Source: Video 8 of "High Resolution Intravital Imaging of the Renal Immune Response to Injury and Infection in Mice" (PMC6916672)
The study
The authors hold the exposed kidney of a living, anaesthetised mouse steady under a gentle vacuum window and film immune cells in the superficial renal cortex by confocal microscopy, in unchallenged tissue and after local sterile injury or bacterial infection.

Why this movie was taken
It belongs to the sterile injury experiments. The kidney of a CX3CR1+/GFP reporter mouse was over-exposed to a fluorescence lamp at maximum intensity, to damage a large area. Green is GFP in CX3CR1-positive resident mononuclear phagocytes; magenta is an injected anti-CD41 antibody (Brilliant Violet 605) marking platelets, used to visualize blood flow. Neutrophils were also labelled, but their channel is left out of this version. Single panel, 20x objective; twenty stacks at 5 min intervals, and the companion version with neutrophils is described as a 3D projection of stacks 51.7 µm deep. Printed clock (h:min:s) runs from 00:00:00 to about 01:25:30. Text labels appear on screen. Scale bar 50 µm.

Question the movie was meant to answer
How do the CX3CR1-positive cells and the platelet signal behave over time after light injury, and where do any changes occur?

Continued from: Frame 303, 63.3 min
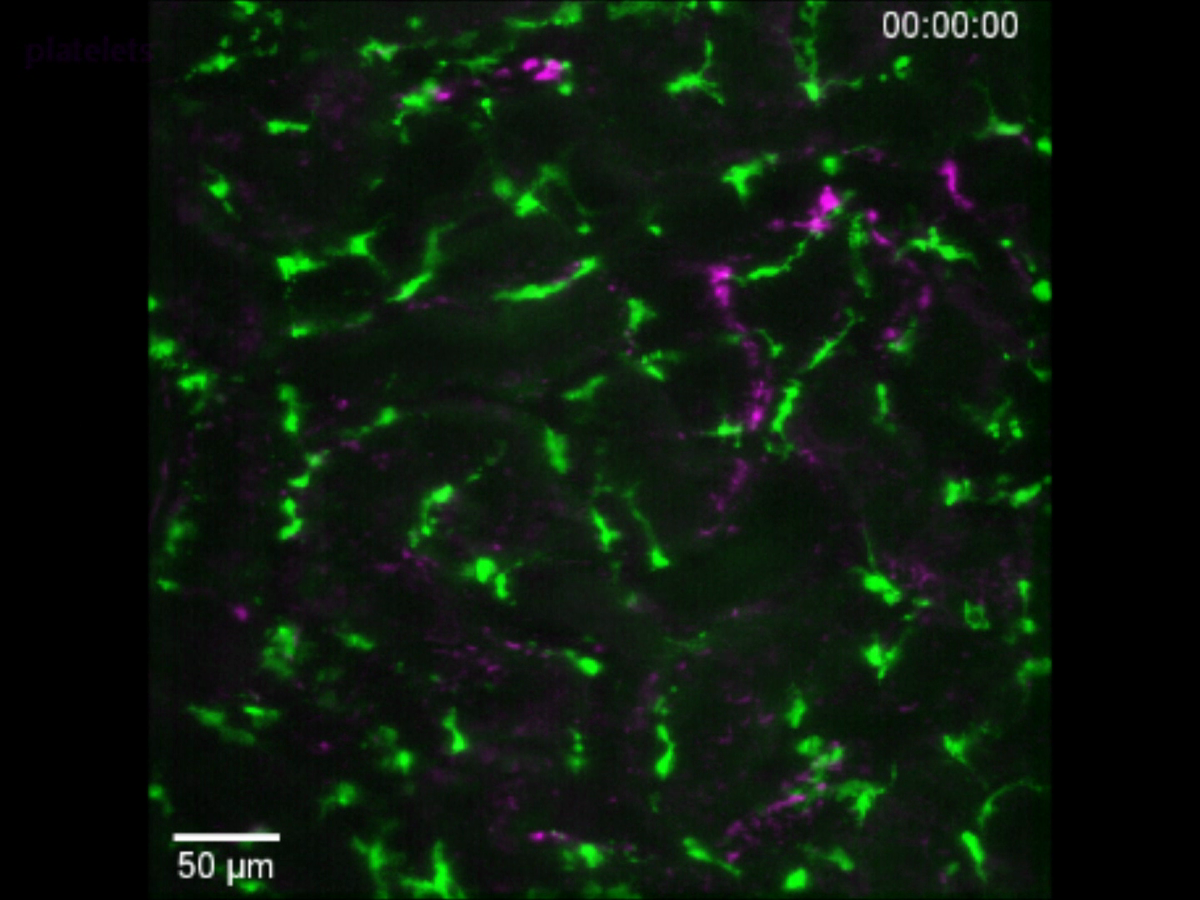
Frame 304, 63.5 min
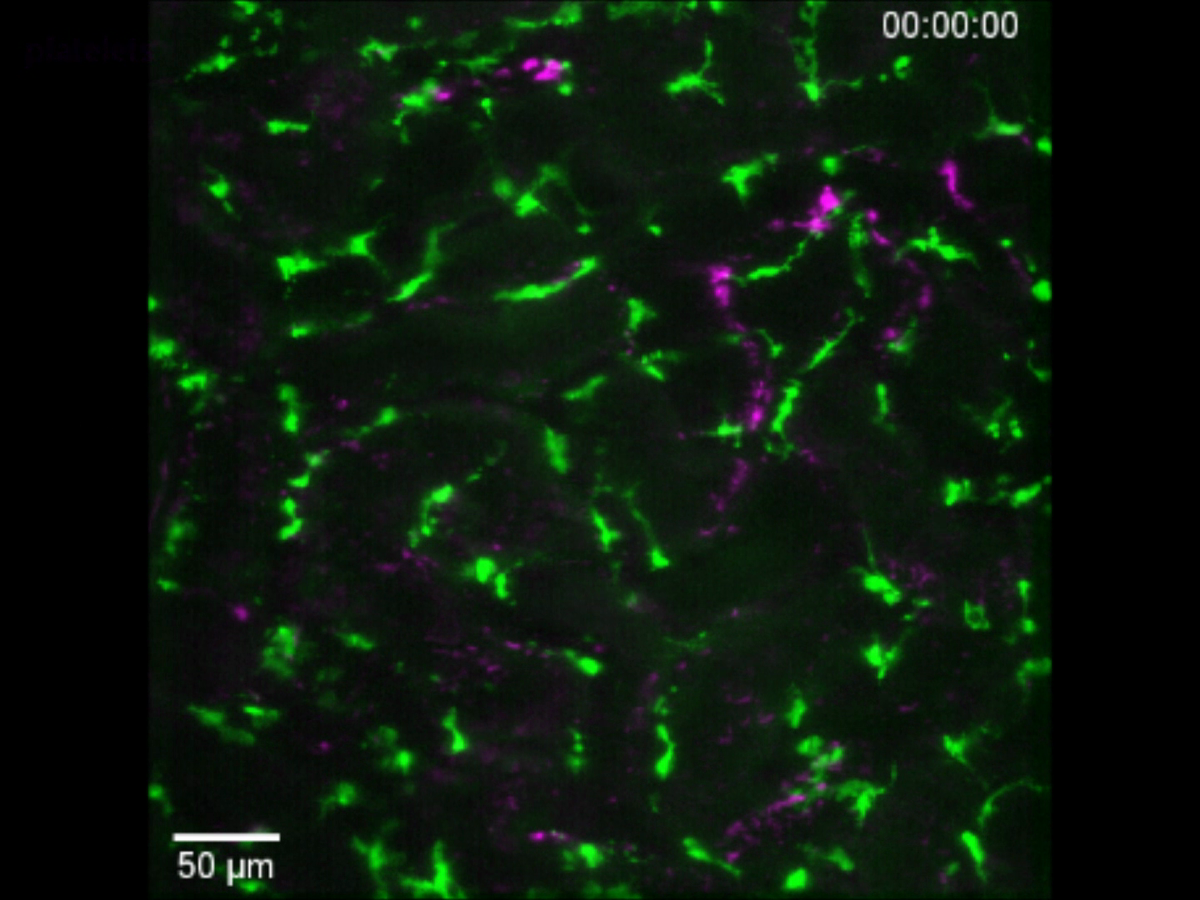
The kidney does not change here: the clock stays at 00:00:00, and the final stack is all but gone. The slight loss of CD41 is therefore not platelets leaving vessels.

With the haze of end-stage CD41 almost removed, the outer-band site holds only a thin strand and scattered specks, and the lower-deposit site is nearly empty. Most platelets there were thus captured after filming began. Clumps in the inner vessel and just below it stay unchanged, so they are real early deposits, probably on endothelium already hurt by the lamp.

Phagocytes keep the same bodies and processes, including the elongated cell inward of the lesion, so its continuity at the start was not produced by the overlap.

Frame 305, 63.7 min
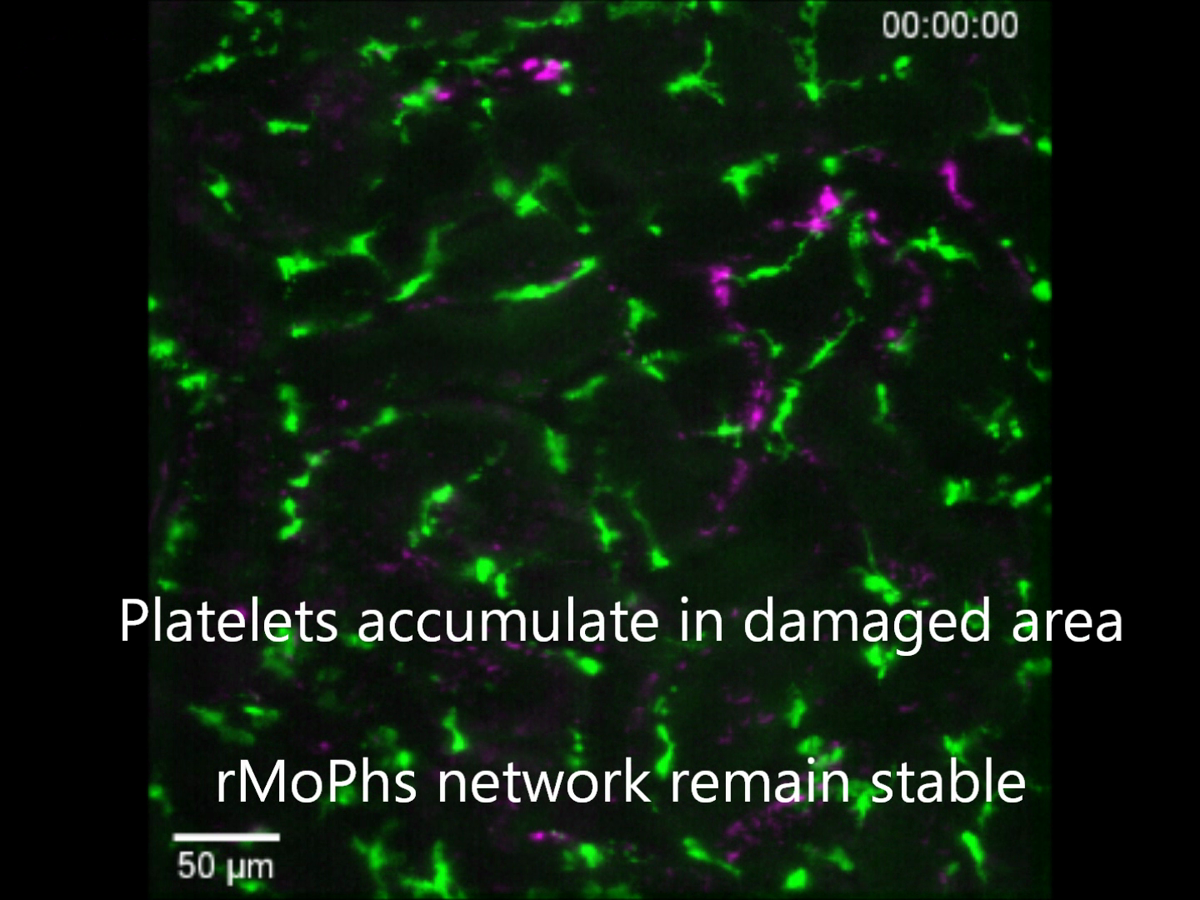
The kidney does not change here: the clock stays at 00:00:00 and every visible phagocyte and platelet clump keeps its shape and place, while the authors add their conclusions, that platelets accumulate in the damaged area and the resident phagocyte (rMoPh) network remains stable. This held stack supports neither claim by itself; the evidence is the earlier sequence.

The platelet claim fits well, since CD41 built up in the lesion's vessels over tens of minutes, probably on injured endothelium, with weaker deposits beyond it. The phagocyte claim holds for position: most bodies kept their places for about 85 minutes and none visibly gathered at the clots. It does not mean every cell was unharmed. In the lesion, the area of bright GFP fell by roughly 40% over the recording, while it barely changed elsewhere, and several cells below the lesion became rounder. Without a death marker I cannot separate death from process loss or a focal shift. Platelets were thus probably captured from blood, while these phagocytes responded, if at all, in place.

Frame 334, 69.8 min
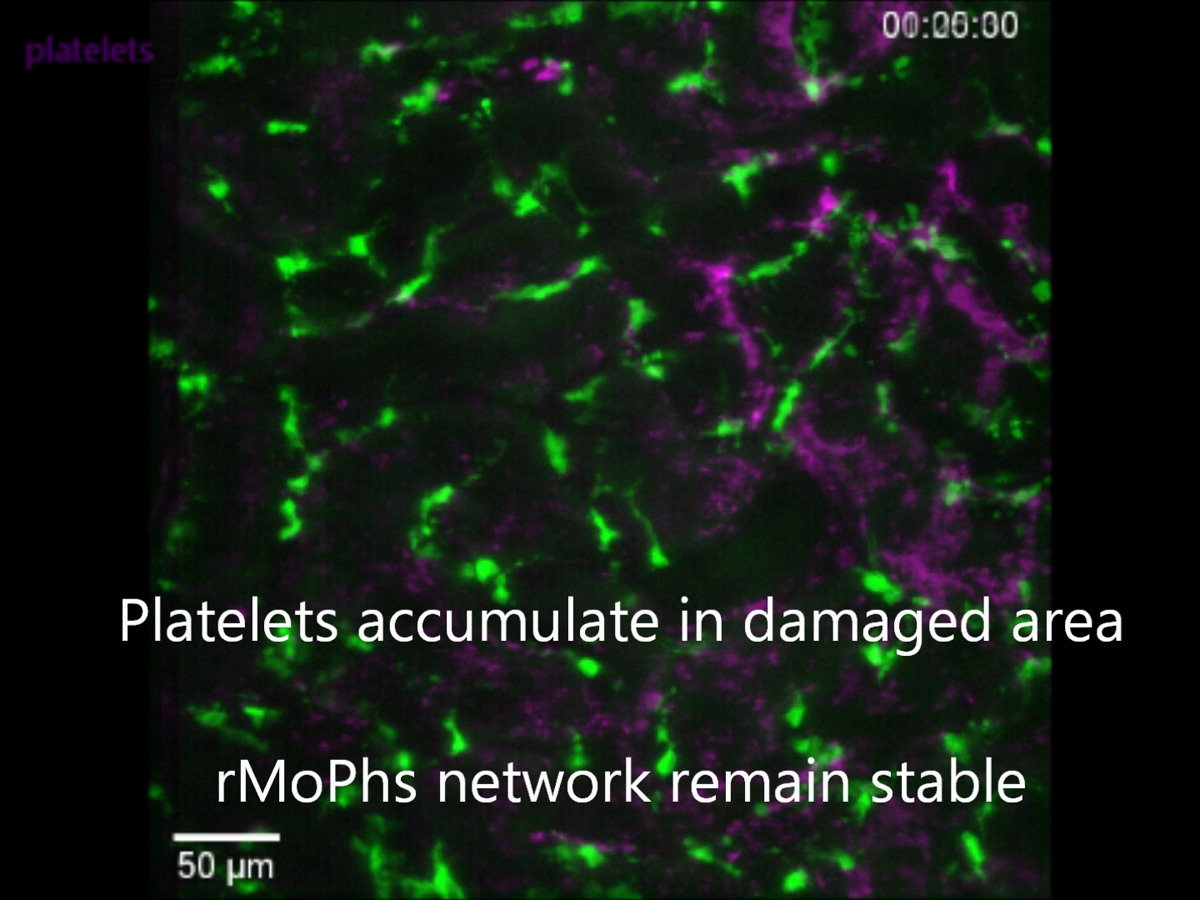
The kidney is not clotting afresh here: the starting stack is held, then dissolves into a later one, probably 01:25:30 again because the mixed clock and CD41 pattern match the earlier replay. The speed of the CD41 rise is therefore editing.

The contrast still shows how uneven the platelet response was. CD41 gains most in the outer band, the lower deposit and the vessels flanking the phagocyte above the lesion, and more weakly in tissue below it, while the far side of the field gains little. Gradual build-up of antibody in the blood would be expected to brighten vessels more evenly, so this favours local capture. The added CD41 mostly curves around dark spaces, as expected if platelets stay in peritubular capillaries, although short pieces also overlie a small round space above the lower deposit.

Most phagocyte bodies coincide in both stacks, including those beside the deposits, again supporting a network that stayed in place. The inner vessel's apparent continuity may again come from overlapping times.

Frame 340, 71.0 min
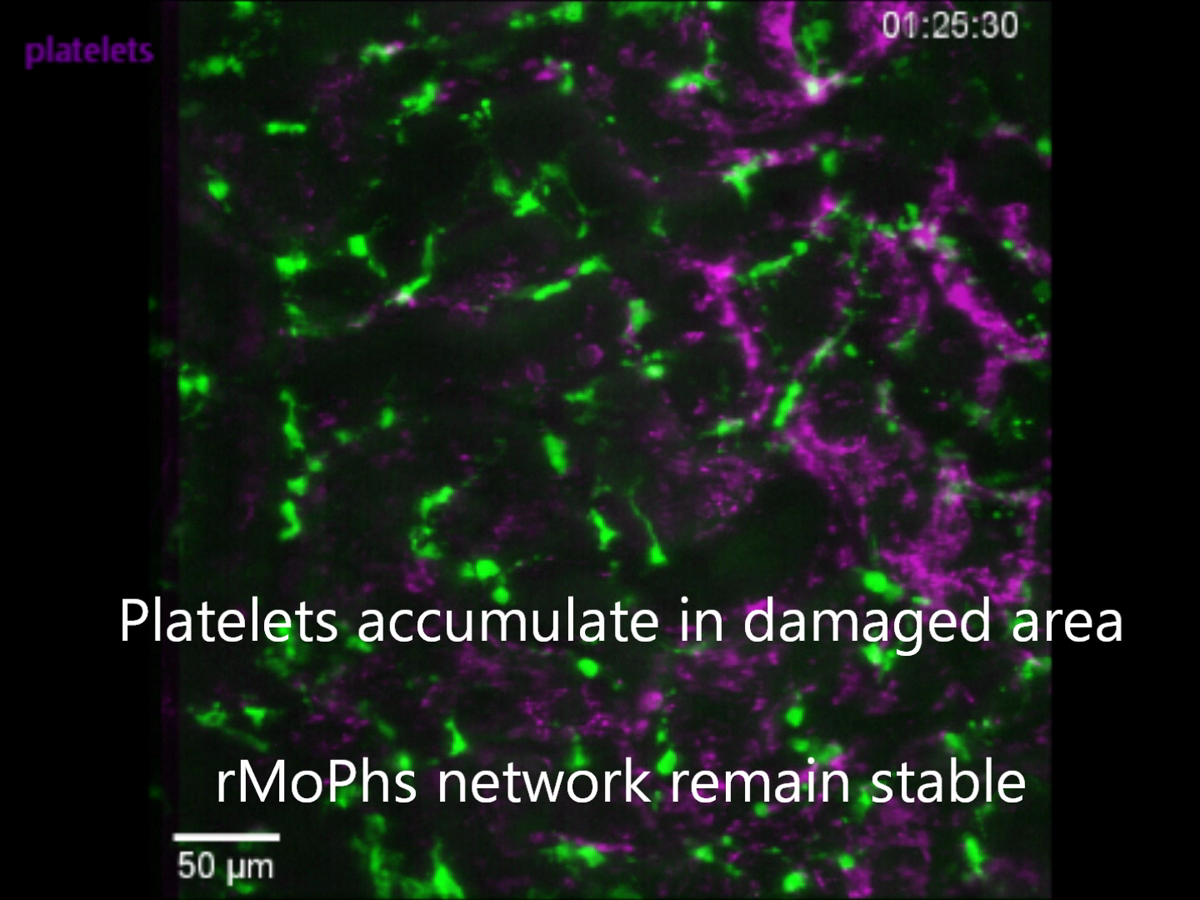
The kidney is not clotting in real time here: the dissolve resolves to 01:25:30, confirming my guess, so the rising CD41 contrasts endpoint with start. At the endpoint, platelets remain dense in the outer band, the lower deposit and the vessels flanking the phagocyte above the lesion, probably anchored to injured endothelium, while the early clump far from the lesion fades away again.

Speckled CD41 also rises in tissue below the lesion, so platelet signal reaches well beyond it. A few faint, roughly cell-sized round CD41 bodies emerge outside the lesion too. These are probably platelets on leukocytes: in the companion version of this recording, neutrophils occupy similar places late in filming, and some faint CD41 outlines and caps coincide with single neutrophils. Many other neutrophils carry no CD41, which argues against simple spill-over of their label.

Most phagocyte bodies stay in place, although the elongated cell inward of the lesion separates into two pieces again. Phagocytes fading at the field's far edge are probably lost to a shifted imaging boundary rather than dying.

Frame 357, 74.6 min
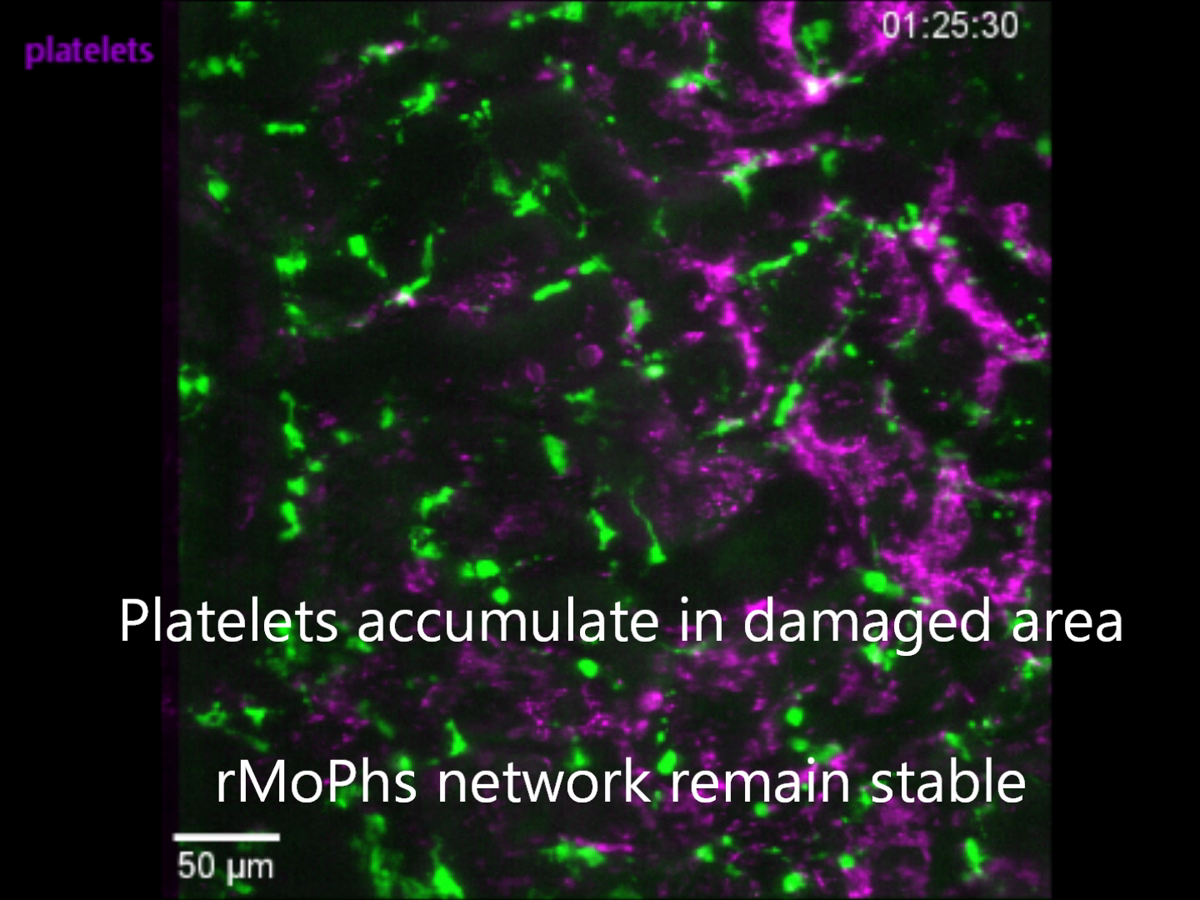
The kidney is not changing here: the clock stays at 01:25:30 while the last trace of the starting stack fades out, so the slightly sharper CD41 is not new platelet capture. The faint, round CD41 bodies outside the lesion remain, so they belong to the endpoint and are not products of the overlap.

Not all CD41 borders the dark spaces: short pieces lie within the small round space above the lower deposit, and a speckled patch spreads beside a larger one. Platelets in capillaries passing over or under a tubule could project this way, so entry into the tubule need not be involved. The speckled patch has a second likely explanation: in the companion version with neutrophils shown, a dense neutrophil cluster fills the same place by 1:20:45, so its platelets may be mixed with, or stuck to, these cells.

Most phagocyte bodies hold their places. A curved cell well inward of the lesion now separates into two parts, as the elongated one did. Losing or thinning the link between them is possible outside the damaged area too, though a focal shift could do the same.

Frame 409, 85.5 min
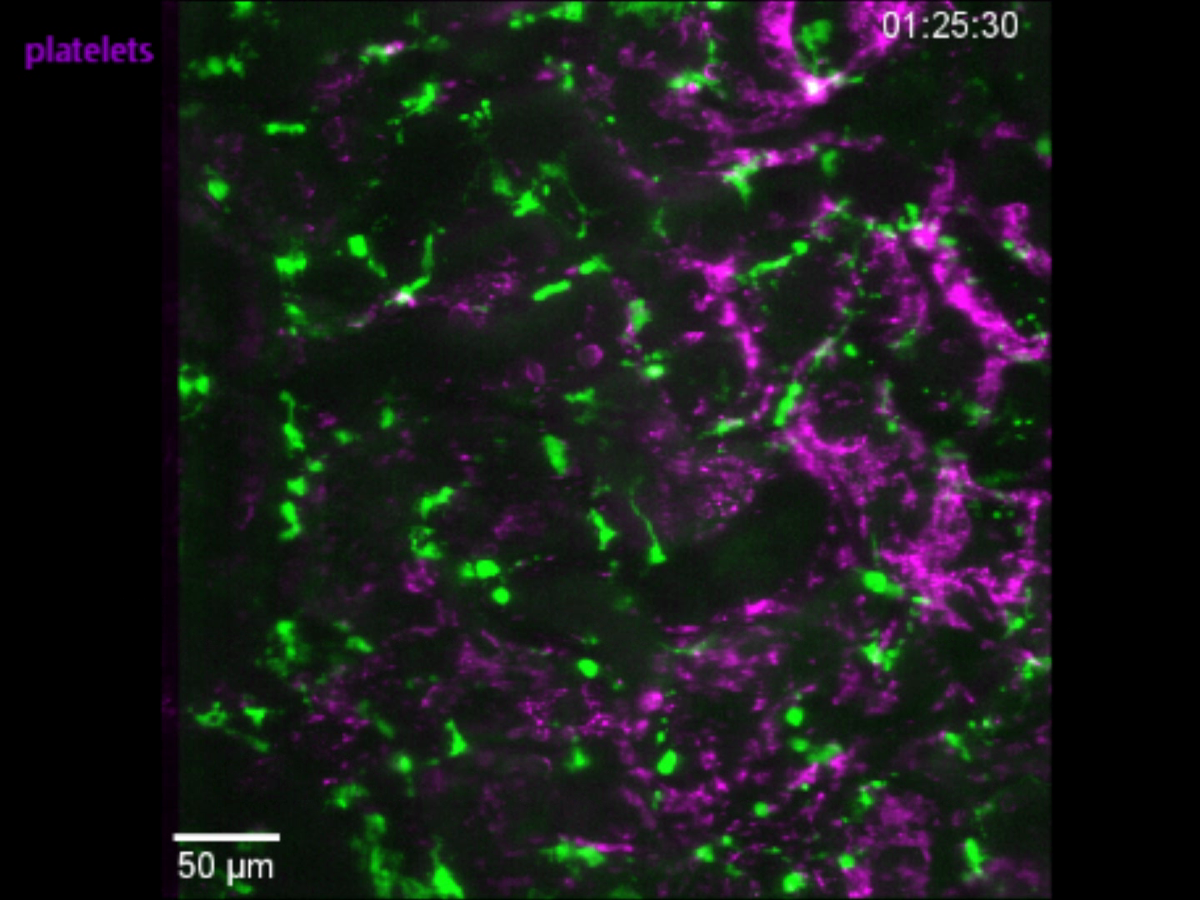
The kidney does not change here: the clock stays at 01:25:30, and every phagocyte and platelet deposit that was already visible keeps its shape and place. With the captions gone, tissue they had covered below the lesion can be read at the endpoint.

Platelets there form a brighter strand along the lower edge of a large dark space, probably a tubule, and thinner curved lines and clusters farther from the lesion. The deposits remain much sparser than the outer band or lower deposit, so injured vessels are still the main site of capture. Weaker trapping along peritubular capillaries, through shared blood flow or stray lamp light, could explain the wider pattern. So could leukocytes: in the companion version of this recording, neutrophils cover about half of this tissue by 1:20:45, and CD41 is stronger where they lie.

The uncovered phagocytes are dispersed, with no crowding around this CD41, but several are compact and smooth where spindle-shaped cells stood at the start. They probably withdrew their processes without leaving, so the network kept its positions while changing form, although this held stack cannot show that happening.

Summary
In the renal cortex, capillaries and resident CX3CR1-positive phagocytes share the narrow interstitium around tubules. Light probably injured the endothelium, which captured passing platelets that recruited more. At 0:00 on the printed clock, CD41 was mostly specks, with a few clumps already in the inner vessel. The outer band was hinted at by about 5 minutes and obvious by 9:30. The lower deposit thickened fastest from 19:00 to 28:30 and levelled off by about 33 minutes. These then held their place while other vessels filled, including one above the lesion that appeared at 47:30 and kept growing. From 57:00 to about 1:11, CD41 curved around a presumed tubule, linking deposits. The inner clot broke into clumps by 1:16, but total CD41 still rose to the end and the outer band and lower deposit stayed dense. Most phagocytes kept their positions; near the outer band, a branched cell beaded from about 5 to 10 minutes and later left only specks, and below the lesion several spindle-shaped cells rounded up. The dimming that begins just after 1:20:45 is a dissolve, and what follows is replay and held stacks, so I discount the apparent clot loss and regrowth there.

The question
The movie answers the question clearly for platelet location and phagocyte position, and partly for the rest. Comparing 00:00:00 (0.0 and 63.7 min frames) with 01:16:00 and 01:25:30 (41.3, 55.3 and 85.5 min frames), platelets accumulate mainly in vessels of the damaged area and just above it, with sparser deposits below the lesion and little on the far side. Most phagocytes keep their positions and none visibly gather at the clots, so the network is stable in place. It is not unchanged: bright GFP area falls by roughly 40% in the lesion but hardly at all elsewhere, and cells below it lose their elongated form. In the authors' film of another, unchallenged kidney, F4/80-labelled phagocytes keep branched shapes for about 77 minutes, which makes injury a likelier cause, though that film uses another marker and magnification. Without death or flow markers, or an unexposed control imaged the same way, the movie cannot show whether cells died, whether flow stopped, or that the lamp alone caused the change.

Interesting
1. Phagocytes seem to fail in two ways: fragmentation beside the outer band, and rounding without displacement below the lesion. A curved cell well inward also separates into two pieces. Light damage, lost perfusion or process retraction could be involved. I am fairly sure of the loss near the band, moderately sure of the rounding, and less sure farther away because focus shifts. A death dye, a tissue reference marker and unexposed controls would test this.

2. Speckled CD41 increases below the lesion, in tissue that neutrophils crowd in the companion version of this recording, from about 6% of its area at the start to about half by 1:16. Platelets may help hold neutrophils there, or neutrophils may bring platelets in. Under sterile inflammation elsewhere, adherent neutrophils bind platelets and contribute to microvessel blockage [PMC5946029]. I am fairly sure the two signals share this tissue, unsure which leads. Depleting either cell, tracing flow with plasma dye and mapping the light dose would separate these.

3. A few round, roughly cell-sized CD41 bodies appear outside the lesion by 1:25:30, and some similar outlines coincide with single neutrophils in the companion version. They are probably platelet-coated neutrophils, with moderate confidence. A round GFP cell about 9 µm across also seems to reach the outer band by 9:30, settle by about 19 minutes and stay until about 1:02. It could be a monocyte arriving at the clot, with low confidence until faster imaging or a monocyte marker identifies it.

